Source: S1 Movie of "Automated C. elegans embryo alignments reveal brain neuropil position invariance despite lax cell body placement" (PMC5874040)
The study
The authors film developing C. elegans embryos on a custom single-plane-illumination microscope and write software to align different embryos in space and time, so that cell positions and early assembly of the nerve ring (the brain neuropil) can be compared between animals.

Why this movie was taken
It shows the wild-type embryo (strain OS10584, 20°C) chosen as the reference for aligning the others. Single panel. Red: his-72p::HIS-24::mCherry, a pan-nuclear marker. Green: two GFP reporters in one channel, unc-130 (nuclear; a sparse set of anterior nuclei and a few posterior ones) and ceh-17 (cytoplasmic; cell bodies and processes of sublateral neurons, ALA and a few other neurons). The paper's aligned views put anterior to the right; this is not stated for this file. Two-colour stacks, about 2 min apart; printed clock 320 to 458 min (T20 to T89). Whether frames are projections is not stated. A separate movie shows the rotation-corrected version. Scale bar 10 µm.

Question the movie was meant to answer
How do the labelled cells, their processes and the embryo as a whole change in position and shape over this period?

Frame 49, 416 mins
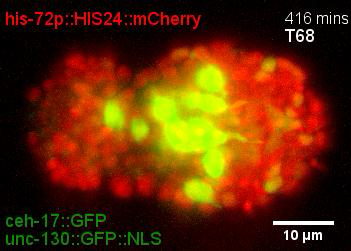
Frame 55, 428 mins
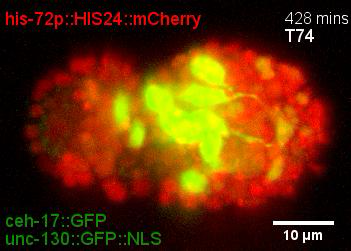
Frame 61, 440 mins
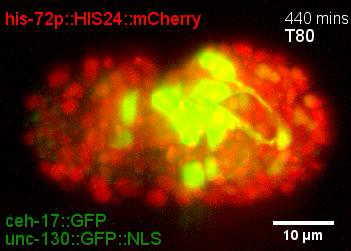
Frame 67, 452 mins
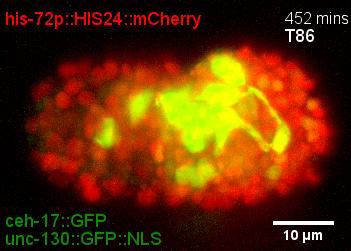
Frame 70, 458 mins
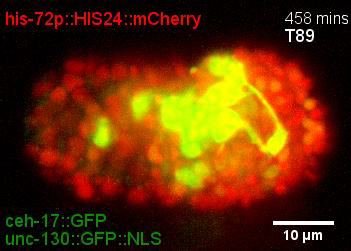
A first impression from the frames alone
Two tailward cells swap axial order within half an hour. The spindle-derived cell starts as the more tailward of the two (422 to 428 min). They draw level by about 434 to 438 min, and by 458 the former headward neighbour lies clearly tailward of it, a relative shift of roughly 9 µm from 428 to 458 min estimated from the close-ups. The neighbour dims, changes shape and recovers on the way. Inference: cells on opposite sides of a folding body would slide past one another, but active migration or body twisting could do the same. Either way their relative position is a sensitive gauge of internal shear that whole-embryo alignment must handle.

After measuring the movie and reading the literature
Two cells trade places as embryo folds
Two glowing cells behind the forming brain slide past each other in the picture within about half an hour in both embryos filmed, probably because the folding worm carries its tail half and trunk half in opposite directions, though whether the cells also move past their own neighbours could not be settled.

The test that would settle the cause, following both cells and their own neighbours in 3D along the body axis, cannot be run on these flat movies, and the 2D substitute was mixed. The exchange itself is solid.

Two GFP-positive cells lie tailward of the sublateral neurons. Until about 436 min the spindle-shaped cell A is the more tailward; by 458 min its neighbour B is. Their x-separation runs from -18 px at 428 min through zero at 438-440 min to +36 px at 458 min, about 8.9 µm. Both are visible in every frame. B dims, spreads and recovers while A stays bright; depth and shape change cannot be separated.

The crossing is seen in 2 of 2 embryos: the reference (S1, and S2 after rotation correction) and the S3 test embryo, about 13 min earlier. Still panels of two cam-1 embryos in S3 Fig show the same final arrangement, without its history.

The embryo is folding at this time. Near the upper edge 7 of 7 trackable nuclear features moved towards the head, and near the lower edge 7 of 7 moved away (5 of 5 and 6 of 6 in S2). A moves with the first group and B as far as the second. A's neighbours agree with A: 11 of 12 short tracks in S1, 9 of 11 in S2. B's do not agree cleanly: 1 of 9 in S1 and 6 of 9 in S2 moved its way, and three longer windows beside it all moved opposite. Overlapping depths may explain this, but so would B sliding past its neighbours.

I therefore favour carriage by opposite limbs of the fold (about 65%), with active sliding of B as the main rival (about 25%). That A is in the tail limb, that order along the body never changes, and that the cells are DA8 (A) and DB5 (B) are inferences. The paper lists both neurons as ceh-17-positive, and DA8 ends in the preanal ganglion, which suits A.

The passages I read in the source paper do not describe the exchange, though its movies contain it. It treats bulk rotation and warns that its method does not suit local, non-affine transformations. The nearest opened papers describe nerve-cord assembly at these stages and dragging versus migration of other neurons. What is left as new is small: one cell pair, two embryos, and a timing difference. The reader's measurement stands; of the reader's causes, opposite-side sliding is favoured but not shown.

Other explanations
1) Active migration or intercalation of B past its neighbours, alone or added to folding: about 25%. For: B's S1 neighbours mostly do not share its motion (1 of 9; 0 of 3); B reshapes; cord motor-neuron progenitors rearrange between bean and 2-fold stages. Against: in S2, 6 of 9 neighbours do move with it, and the lower-edge nuclei move as far. 2) Bulk rotation or twist about the long axis: about 7%. Against: the swap remains in rotation-corrected S2. For: B's neighbour count changes between S1 and S2, so rotation affects the apparent neighbours, and residual local twist is not excluded. 3) Identity error, one cell fading and another appearing: about 3%. For: B dims at the crossing and its track steps 7-9 px between frames 61 and 62. Against: it is present in every frame, and S3 shows two cells throughout. 4) Blur or display artefact: under 1%; A stays stable while B dims.

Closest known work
Nearest opened: PMC12393719 (passages): DD/DA/DB progenitors assemble the cord between bean and 2-fold stages, DA8 ends in the preanal ganglion, motor-neuron order is stereotyped. Same neuron classes; measured in L1, not followed through folding. PMC4764590 (passages): untwisted embryos, ALA and AIY carried passively, CANs migrate. Same question of dragging versus migrating; other cells, mostly later stages. PMC5469364 (Shah 2017, cord convergent extension): not openable, known only as cited in PMC12393719. Left as new: only the image-order exchange of this posterior pair in two embryos and its ~13 min timing difference; the searches did not find it described.

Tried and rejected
Grid flow in red: shows counter-flow, but mid-embryo rows conflict, including +2 to +4 px/frame rightward around B's row at frames 50-56 in S1. Neighbour windows and tracks: clear for A, contradictory for B; synthetic-shift control recovered -3 px in 3 of 3. Rejected: bulk rotation as sole cause, identity switch, global bleaching. First report's 75% lowered because of a check. Shah 2017 could not be read.

